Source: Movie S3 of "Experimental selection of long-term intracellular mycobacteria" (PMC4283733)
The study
The authors infected RAW 264.7 mouse macrophages with Mycobacterium bovis BCG, then washed, split and re-plated the culture for at least 2 years. They use this long-term infected culture to study how host cells and bacteria behave together, and to recover bacteria for comparison with the starting strain.

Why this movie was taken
It is part of the live imaging of small groups of infected cells in the long-term culture. The bacteria constitutively express GFP (green), so green shows where bacteria are; the macrophages appear in greyscale and carry no fluorescent label mentioned for this movie. Single panel, one confocal focal plane, 63x oil objective. The caption gives one image every 40 s over 37.5 h; the printed clock (h:min:s) in this file runs from 18:27:28 to 27:36:48. About half the frames appear to be repeats, so distinct images may be about 80 s apart. Scale bar 10 µm (from the matching figure).

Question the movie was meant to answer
How do infected macrophages in the long-term culture behave over time, and where are the bacteria they carry as this happens?

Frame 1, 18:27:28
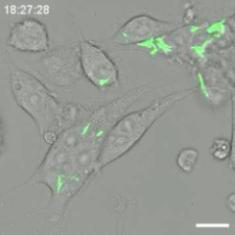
RAW 264.7 macrophages are phagocytes that normally enclose a bacterium in a phagosome, then acidify it and fuse it with lysosomes to digest the contents. Mycobacteria such as BCG are known from other work to stall that maturation and survive in the vacuole. In a culture kept for years, infection can last only if bacterial growth, host division, host death and transfer between cells stay roughly in balance. This movie follows live cells and their GFP-expressing bacilli to see how that balance plays out.

The bacterial load is already very uneven. The large spread macrophage carries a few separate rods about 2–5 µm long, and a neighbouring spindle-shaped cell holds one small cluster near one end. Several others show none, although bacteria outside this single focal plane would be missed. The lightly loaded cells keep smooth outlines and long processes, so they appear to tolerate their bacilli. Dense bacterial aggregates lie instead in and against a granular, poorly bounded cell mass, with one streak of about 8 µm that is probably several bacilli aligned. That mass may be a heavily infected, deteriorating cell or several overlapping ones. Small, rounded, refractile bodies nearby are probably dying cells or their remains. GFP marks bacterial position, but cannot show whether a bacillus sits in a vacuole.

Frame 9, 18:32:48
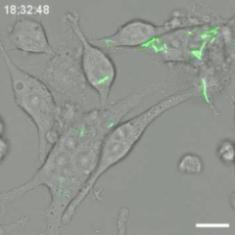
The macrophages are actively reshaping themselves, and the bacilli go where the host cytoplasm takes them. The spindle-shaped cell pushes a thin process about 8 µm from one pole in five minutes, probably by actin assembly, then extends another toward the large spread cell. Its bacilli, now resolved as a rod, stay in the cell body. The neighbour beside the aggregates also lengthens, and its small bacterial signal moves about 5 µm into the new process.

In the large cell, one rod shifts about 4–5 µm while its companion barely moves. Mycobacteria lack flagella, so vacuole transport along microtubules or local cytoplasmic flow probably carries it. The fading rods nearby have probably left the focal plane; aggregates elsewhere also look thinner, so this is not evidence of killing.

I should revise my view of the granular mass: it includes at least one heavily loaded cell with a continuous edge, so a heavy load need not mean imminent death.

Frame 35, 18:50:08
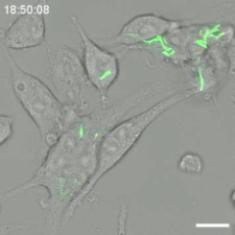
The macrophages keep extending and withdrawing processes, so carrying a bacillus into one does not commit it to leaving the cell. The neighbour beside the aggregates pulls back toward the heavily loaded mass, and its small bacterial signal returns from the process to the cell body within about five minutes, then stays there. The spindle cell's lower process shortens, extends and shortens again while its rod remains in the body. In the large cell, the more mobile rod reverses and travels back about 5–6 µm, ending close to where it lay at 18:27, while its companion hardly moves. This out-and-back path fits local transport better than whole-cell drift.

The dense aggregate next to the neighbour opens into a zigzag chain. BCG takes many hours to divide, so host movement has probably pulled a clump apart without separating it; mycobacteria's waxy envelopes are known to hold them together. The long streak shifts about 3 µm toward the mass as fine projections around it change. The long cell's tip lies close by, but no transfer is visible.

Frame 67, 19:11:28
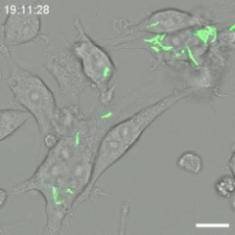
The heavily loaded macrophage rearranges its bacilli in several directions at once rather than passing any on. Its long streak tilts and moves about 7 µm inward over 20 minutes, away from the long cell's tip, so transfer there looks less likely. One aggregate becomes compact, while the zigzag chain splits into shorter pieces and a bright bundle separates toward the far edge. Contraction and cytoplasmic flow probably cause this; it is too fast for BCG growth. The neighbour slides about 6 µm along this cell with its small bacterial signal.

The spindle cell pushes out, withdraws and re-extends its lower process, but keeps its rod in the body. By 19:11 a separate rod about 3 µm long lies between that process and the large cell. It may have risen into focus in a thin cell margin, perhaps as the large cell's mobile rod; release is unproven. The large cell's faint rods also brighten, supporting focal loss over killing.

A granular, blebbed body without visible bacteria, probably a dying cell, has drifted about 10 µm since the start, so it is loose rather than attached.

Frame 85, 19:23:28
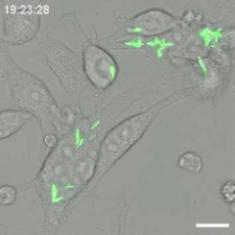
The large macrophage draws a distant bacillus in towards its centre, which makes release of that rod less likely. The separate rod lingers until about 19:15, then travels some 9 µm in four minutes to lie beside the less mobile rod. Motor-driven vacuole transport or inward actin flow through a thin margin could do this; uptake of an external bacillus remains possible. Another rod then appears near the same margin, probably from another focal plane.

The spindle cell withdraws its lower process and rounds up, keeping its bacilli pressed against one side. This could be a motility pause or a step towards division; no mitotic figure is visible.

The heavily loaded cell's chain now splits into two clumps, one moving outward as the neighbour slides about 5 µm the same way. The streak also returns about 4 µm towards the long cell's tip, but no transfer is visible.

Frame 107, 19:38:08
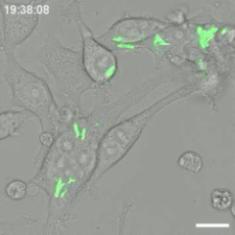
The spindle cell was pausing rather than starting division: it sends out a process again from its upper pole and becomes teardrop-shaped, with nucleoli still visible and its bacilli still against one side of the body.

The neighbour now crawls away from the heavily loaded cell. Its bacterial signal first slips about 2–3 µm back, then moves roughly 7 µm outward, while the cell body slides about 7 µm, mostly after 19:31, flattening as it reaches the spindle cell. The outer clump follows part of the way, thinned to a narrow bundle along the neighbour's edge. It could lie in a stretched process of the heavily loaded cell or already in the neighbour; one plane cannot settle ownership, so transfer is unproven.

In the large cell, rods repeatedly converge, stretch outward around 19:31 and return as a side-by-side pair. This back-and-forth motion favours vacuole transport by opposing microtubule motors, perhaps, over steady inward flow. The streak's late fading is probably focal.

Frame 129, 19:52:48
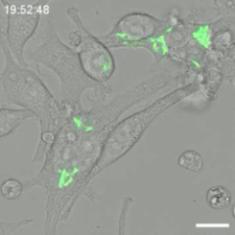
The neighbour stops flattening and draws its body into an oval, lifting clear of a taut, concave strip of cytoplasm beneath it. The narrow bacterial bundle stays in that strip, and scattered signal links it back towards the outer clump. This favours a stretched process of the heavily loaded cell as its host, so transfer looks less likely, though a trailing edge of the neighbour remains possible.

The outer clump opens into a loose lattice of rods and another rod appears beside it, while the main aggregate packs into a wedge, again probably by host deformation. The streak sharpens again by 19:44 and then tilts, confirming that its fading was focal. The long cell's broadened process advances towards it without taking up any bacteria.

The large cell shifts about 3 µm upward, its nucleoli and both bacterial groups moving together, so this is mainly whole-cell movement; within it, the upper pair still rearranges. The spindle cell broadens its upper process but keeps its now dimmer bacilli in the body, probably partly out of focus.

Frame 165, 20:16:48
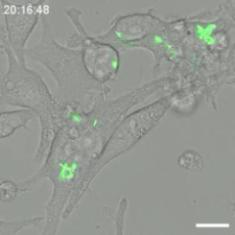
The large macrophage sends a bacillus on an excursion into its broad process toward the heavily loaded cell and takes it back. After 19:56 one rod runs outward, covering about 10 µm by 20:04, pauses until 20:08, then returns, reaching within about 2 µm of its starting point by 20:14; by 20:16 only one rod is sharp there, so the other has joined the group or left focus. An out-pause-return path supports bidirectional vacuole transport. In macrophages, small phagosomes are known to reverse often, with actin as well as microtubule motors involved (PMC5719076). The process did not hand over its rod.

The long cell shortens and thickens, withdrawing its tip about 10 µm without visible bacteria. This ends its approach to the streak, which lengthens around 20:08 and then fades, probably out of focus, as granular, ruffled cytoplasm of unclear ownership spreads beside it. The heavily loaded cell's wedge opens into lobes, and its outer clump draws into a compact knot with a trailing chain.

The bundle beside the neighbour blurs but never leaves the strip, while a sharper rod lies at the cell's margin; their host is still unclear. The spindle cell rounds up again, trailing thin fibres; its nucleoli remain visible, arguing against mitosis so far.

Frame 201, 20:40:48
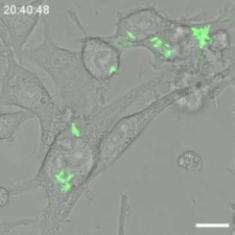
The large macrophage draws its body back from the heavily loaded cell and takes its bacilli along: nucleoli and both bacterial groups shift roughly 3–5 µm the same way, so much of this is whole-cell movement. The travelling rod adds its own path, closing on its companions by 20:24 and fading by 20:28; it probably joined them, though focal loss remains possible.

The blurred bundle stays in the strip beneath the neighbour and brightens. The rod moves about 3–4 µm separately from it, probably inside the neighbour, while the bundle still fits a process of the heavily loaded cell.

The long cell reverses its withdrawal, stretching a tapered arm into the granular ruffles as its body moves back, without visible uptake. The streak sharpens, then fades again, while another faint signal appears along the heavily loaded cell's far edge.

The spindle cell stays rounded with nucleoli visible, so mitosis is still unsupported.

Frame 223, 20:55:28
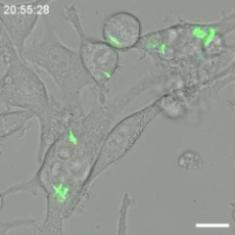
The neighbour abruptly lets go of its spread shape: between 20:48 and 20:51 it turns from a flattened oval into a smooth sphere about 11 µm across, while its rod stays inside against the lower edge. Rounding with a crisp, unblebbed outline and no clear nucleoli fits entry into mitosis, driven by cortical tension and loss of adhesion. No chromosome plate is visible, so simple detachment remains possible. If it divides, its bacilli could be shared unequally.

The concave strip disappears as the cell rounds, and its blurred bundle gathers between this cell and the spindle cell, then merges by 20:54 with the rod's signal at the sphere's edge. The strip was therefore probably the neighbour's own trailing edge, drawn in with its bacilli, rather than a process of the heavily loaded cell.

The spindle cell, by contrast, re-extends a lower process, its bacilli shifting towards the base. The large cell carries nucleoli and both bacterial groups another 2–4 µm back, its lower group packing into a rosette. The heavily loaded cell's wedge splits into two lobes, and the long cell's arm shortens without visible uptake.

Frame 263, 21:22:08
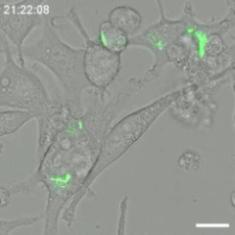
The neighbour divides, confirming that its rounding was mitotic, and its visible bacilli all go to one daughter. It stays spherical for about 20 minutes, is elongated at 21:12 and already pinched into two round cells at 21:14, as expected when an actomyosin ring closes after chromosome separation. The bacteria had stayed against the edge facing the spindle cell, near what became one pole, so the furrow left them on one side. That daughter now carries a streak of about 4–5 µm plus fainter signal along its opposite edge; its sister shows none in this plane. Division can thus yield an apparently uninfected cell without any bacterial killing, an outcome also reported in dividing macrophage-like cells carrying yeasts (PMC2535564). The extra signal suggests more than one rod, in keeping with the strip bundle having been the neighbour's own.

The spindle cell withdraws its lower process and rounds, its bacilli fading by 21:04, probably out of focus. Its nucleoli are now hard to see, so it may be approaching mitosis, but this is uncertain. The heavily loaded cell repacks its two lobes into one bar without dividing.

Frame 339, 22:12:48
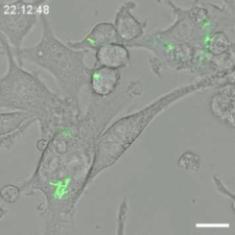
The spindle cell now divides too, and again its clear bacilli go to only one daughter. It becomes a sphere by 21:31, when its bacilli return to focus against the lower edge, confirming that their earlier fading was focal. From about 21:38 to 21:50 a pale band crosses its middle, at right angles to the later division axis, probably the chromosomes at metaphase. The bacilli stay near the lower pole; the cell lengthens at 21:51 and is two round cells by 21:54. The lower one holds the bacilli. Its sister has only a blurred signal along its border with the neighbour's infected daughter, and either cell could own it, so inheritance here may not be all-or-none.

The neighbour's daughters are re-spreading: the infected one slides sideways and flattens with its streak at the base of a new process, while its sister grows a short protrusion. Carrying bacilli blocked neither division nor recovery.

In the large cell, a rod ventures about 5 µm beyond the lower group by 21:33 and merges back after 21:55, so the denser rosette reflects regrouping rather than growth. The heavily loaded cell's bar breaks into a chain of clumps. The long cell extends past it without visible uptake, and the granular mass at its arm rounds up and drifts away as a separate body.

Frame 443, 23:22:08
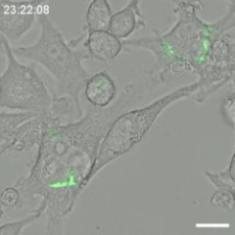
The two sisters from the spindle cell's division now take different courses. The one without clear bacilli flattens and moves away to join the neighbour's daughters. The infected one stays round, is briefly lobed around 22:32 and 22:47, then rounds again without spreading. Its bacilli blur, sharpen and blur again, so they are moving through focus. Load alone probably does not explain the delay, since the neighbour's infected daughter re-spread. That daughter also shows almost no bacterial signal by 23:11, though its streak was bright at 23:07, so disappearance from this plane is more likely than clearance.

The large macrophage proves to be multinucleate: three separate nuclear outlines, each with a nucleolus, are clear by 23:03. A rod leaves its upper group by 22:15, lies about 8 µm away at 22:26 and fades by 22:36; a bright signal is back at the group by 22:47, perhaps a return, and a rod shows about 11 µm out again at 23:14. The lower rosette unfolds into an L with an 8 µm arm against the nuclei, again rearrangement of existing bacilli. In the heavily loaded cell, bacilli line both sides of a now clearer central, probably nuclear, region. The long cell's arm shortens, still without visible bacteria.

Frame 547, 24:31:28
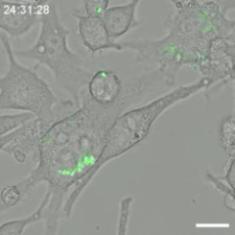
The large macrophage opens its lower bacterial group and closes it again, so the group behaves as separable clusters rather than one fixed clump. The L loosens until, by 24:08, a bar and a compact knot stand apart; by 24:31 they form a chain curving around its nuclei. Vacuole transport or cytoplasmic deformation could do this, and it is too quick and reversible to be growth. Its upper bacilli show as two spots about 8 µm apart along the margin from 23:30. They brighten and fade at different times, one peaking near 24:10 and the other returning at 24:20–24:26, so each crosses the focal plane separately.

The streak reappears from about 23:26 among the neighbour's daughters and later lies in the uppermost cell, supporting focal loss over clearance. The spindle cell's infected daughter still has not re-spread, more than two hours after division; its bacilli sharpen against its upper edge by 23:44 and stay there.

The long cell extends a tail beside the knot without visible uptake. The heavily loaded cell flattens, and its bacilli become looser and dimmer. The large macrophage's signal holds steady meanwhile, so bleaching of the whole field does not explain this; loss from focus probably does, at least in part.

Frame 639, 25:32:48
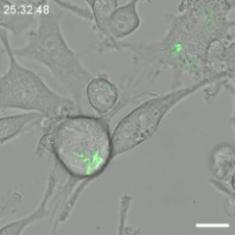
The large macrophage now appears to enter mitosis with all its bacterial groups on board. The nucleoli of its three nuclei fade by 25:02, and by 25:12 its broad process has withdrawn, leaving thin fibres that are probably retraction fibres. By 25:32 it is a smooth sphere about 17 µm across. Loss of nucleoli followed by rounding fits nuclear breakdown and rising cortical tension, though no chromosome plate or furrow is visible. It is much larger than the neighbour was at division (about 11 µm), as its three nuclei would lead one to expect. Macrophages with three or more nuclei also form in other cultures exposed to BCG (PMC8016882).

Rounding also regroups its bacilli. The knot stretches along the edge facing the long cell, and the separated bar moves in beside it. The upper bacilli brighten from about 25:06, probably as the cell gains height, then fade again. If the main group stays on one side, division could be unequal.

The spindle cell's infected daughter becomes oval around 25:12 but still has not re-spread, and its bacilli dim. The neighbour's infected daughter moves toward the field edge, where signal still shows at 25:26 before it is lost from view.

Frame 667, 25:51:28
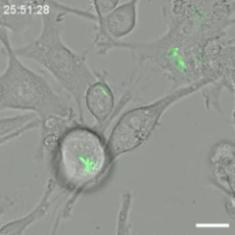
The large macrophage stays rounded but has not divided: it has kept this shape for almost 20 minutes without a furrow, plate or blebs, so mitosis is still likely but unproven. Most of the change comes after 25:44. Its sharp in-plane outline narrows from about 17 to 13 µm inside a thick dark rim, and its centre shifts 3–4 µm away from the infected daughter. It has probably loosened its adhesions and risen, so the plane cuts nearer its underside; true shrinkage is less likely. Its bacilli stay on one side but look more compact and farther from the edge, probably partly from this changed section. The upper bacilli are faint until 25:36, then vanish from focus.

The spindle cell's infected daughter makes a small point at its upper end around 25:42, then loses it and tapers at the opposite end, perhaps a tentative return of polarity. Its rod sharpens under the upper edge. In the heavily loaded cell, the bacilli brighten, dim by 25:47 and return as a chain of about 8 µm, too reversible for growth or killing.

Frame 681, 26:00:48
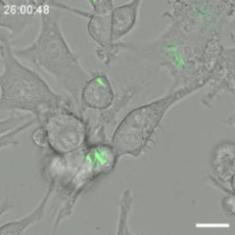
The large macrophage divides, confirming mitosis, and its in-focus bacilli go to one side. It bulges toward the long cell by 25:55, elongates by 25:58, and within another three minutes is cut into separate lobes, a speed that fits closure of an actomyosin furrow. It stayed rounded for about 50 minutes first, against about 20 for the neighbour and the spindle cell, perhaps because the chromosomes of three nuclei take longer to align. The bacilli had stayed on the side facing the long cell and now splay into several rods inside a lobe about 9 µm wide. The opposite daughter, about 11–12 µm across, shows none. A third bright, blurred body lies below them. It could be another daughter from a three-way division, plausible in a cell that had three nuclei, or an out-of-focus part of the infected one; its bacteria, and the earlier upper group, cannot be assessed.

The spindle cell's infected daughter loses its taper and rounds again, so its return of polarity was brief. One of the neighbour's daughters pushes down a process, then largely withdraws it; bacterial signal reappears beside it at the field edge, again arguing against clearance.

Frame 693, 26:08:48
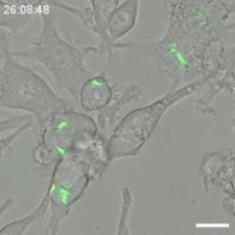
The large macrophage's daughters drop back into the focal plane and begin re-spreading, and both now show bacilli, so the one-sided look came from focus and the split is merely unequal. At 26:08 the in-plane signal is divided roughly two to one. After 26:03 the main bacterial group leaves the lobe beside the long cell and travels about 14 µm in five minutes, ending in the far end of the lower body. That lobe and body form a continuous cell at 26:06, so the third bright body was probably the same daughter, and a three-way division loses support. This daughter lengthens along the old retraction fibres, which in other cells guide re-spreading, and bulk cytoplasmic flow probably carries its bacilli.

The other daughter widens from about 12 to 15 µm. Two rods come into focus by 26:06, probably the earlier upper group; the speed rules out growth. Granular, ruffled cytoplasm remains between the daughters and the long cell, its owner unclear.

Both infected daughters re-spread within minutes, while the spindle cell's infected daughter stays round, so carrying bacilli alone does not explain its delay.

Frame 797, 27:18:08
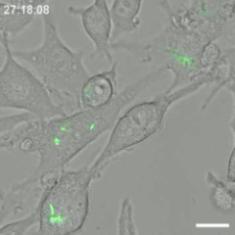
The large macrophage's daughters complete their recovery from division and part, each keeping its own bacilli, so the infection now continues in two spreading cells. The granular, ruffled cytoplasm between them settles onto the lower daughter and is almost gone by 26:38, probably taken back into it. The upper daughter flattens into a thin sheet and sends a broad process between the round cell and the long cell, toward the heavily loaded cell. One bacterial signal leaves its upper group by 26:32 and lies about 8 µm away by 26:43. It then winks in and out there, clear at 26:48, lost for about 20 minutes and sharp again by 27:14, as vacuole transport followed by small focal changes could explain. The lower daughter slides about 8 µm away and enlarges in plane, and its compact clump opens into splayed rods, again too little time for growth.

The long cell draws its blunt end into a tail against the lower daughter, probably pulled by adhesion or actively following, without visible uptake.

The spindle cell's infected daughter has not flattened over five hours after division, but it looks alive: it shows a nucleolus and pokes out short, pointed processes from about 26:14, then mostly withdraws them. Its rod slips along the edge, then blurs, probably by focus.

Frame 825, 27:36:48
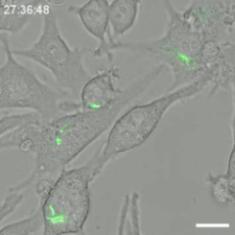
The spindle cell's infected daughter makes its largest shape change yet, more than five and a half hours after division. Its rod slides about 5 µm around the edge to the base, and between 27:34 and 27:36 the outline opens on the opposite side, where short processes had come and gone, into ruffled projections. This is probably another attempt at re-spreading, with cortical flow or rolling of the cell carrying the rod; early blebbing before death remains possible.

In the large macrophage's upper daughter, the bacillus that had separated stays put until 27:27 and is gone by 27:31, probably out of focus. The lower daughter becomes angular around an almost unchanged bacterial group, and the long cell keeps its tail against it without visible uptake. The heavily loaded cell's bacilli pack into a narrower bundle.

Over these nine hours, bacilli pass visibly through three divisions, shared unequally, while transfer between cells is never proven. Division can thus pass infection on here without requiring host death.

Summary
Macrophages in this culture keep crawling, changing shape and dividing while carrying GFP-expressing bacilli, which move with host cytoplasm and probably by vacuole transport. From 18:27 to about 20:40, cells extend and withdraw processes. Bacterial clumps are pulled apart and repacked within minutes, too fast and reversibly for BCG growth. One rod in the large macrophage makes an excursion of about 10 µm into a process and returns (19:56–20:14).

Three infected cells then round and divide: the neighbour by 21:14, the spindle cell by 21:54 and the large macrophage, which has three nuclei, by about 26:00. It stays rounded about 50 minutes, the smaller cells about 20. In the neighbour, visible bacilli go to one daughter; in the spindle cell, all clear bacilli do, with a blurred signal of uncertain ownership beside the sister; in the large macrophage, both daughters receive some, unequally. Its daughters re-spread and separate by 27:18. The spindle cell's infected daughter stays mostly round, poking out short processes, until larger ruffles appear at 27:36. The heavily loaded cell survives and flattens without dividing. Its in-plane GFP falls to roughly a sixth, while the large macrophage's region shows no such fall, so field-wide bleaching is not the cause; loss from focus is likely, true loss unproven. No infected cell is clearly seen to die, although granular bodies without visible bacteria nearby probably include dying cells.

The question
The movie answers this partly. Infected macrophages stay motile and can divide, and their bacilli remain cell-associated through rounding, furrowing and re-spreading. The frames at 21:22 (bacilli in one of two new daughters), 25:32 (bacilli on one side of the rounded large macrophage) and 27:36 (bacilli in both its daughters) show this best. Division can therefore maintain infection here and can also yield cells that look uninfected.

Transfer between cells was never proven, despite repeated close contacts, and neither release nor killing was shown. One focal plane hides bacilli, so "uninfected" is provisional. Nine hours of a few cells cannot show growth balance over years, and GFP cannot show whether bacilli occupy vacuoles.

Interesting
First, cells whose bacilli lay in one or two clusters near one future pole gave them mainly to one daughter, while the large macrophage, with several separate groups, infected both. Clumping may therefore set inheritance: in other macrophage-like cells, separate beads are shared by chance, but yeasts held in one fused phagosome go to one daughter (PMC2535564). With few clusters, chance alone could do the same. I am fairly confident of unequal sharing, but not of complete absence. Z-stacks with chromatin and membrane labels, counting clusters before many divisions and comparing inheritance with chance, would test it.

Second, single rods moved out and back while companions stayed nearly still, at several µm per minute at times. This suggests bidirectional vacuole transport, with moderate confidence; focus changes and cytoplasmic flow could contribute, and actin moves small phagosomes in other macrophages (PMC5719076). Labelling microtubules, actin and phagosomal membranes, then briefly applying nocodazole, a dynein inhibitor or cytochalasin, would test it.

Third, the spindle cell's infected daughter stayed round for over five and a half hours while its sister spread within about 90 minutes. It may be stressed, or poorly attached on top of neighbours. Confidence in an infection effect is low, because other infected daughters spread sooner. Comparing spreading times with three-dimensional bacterial load, adhesion and viability markers across many sister pairs would test it.

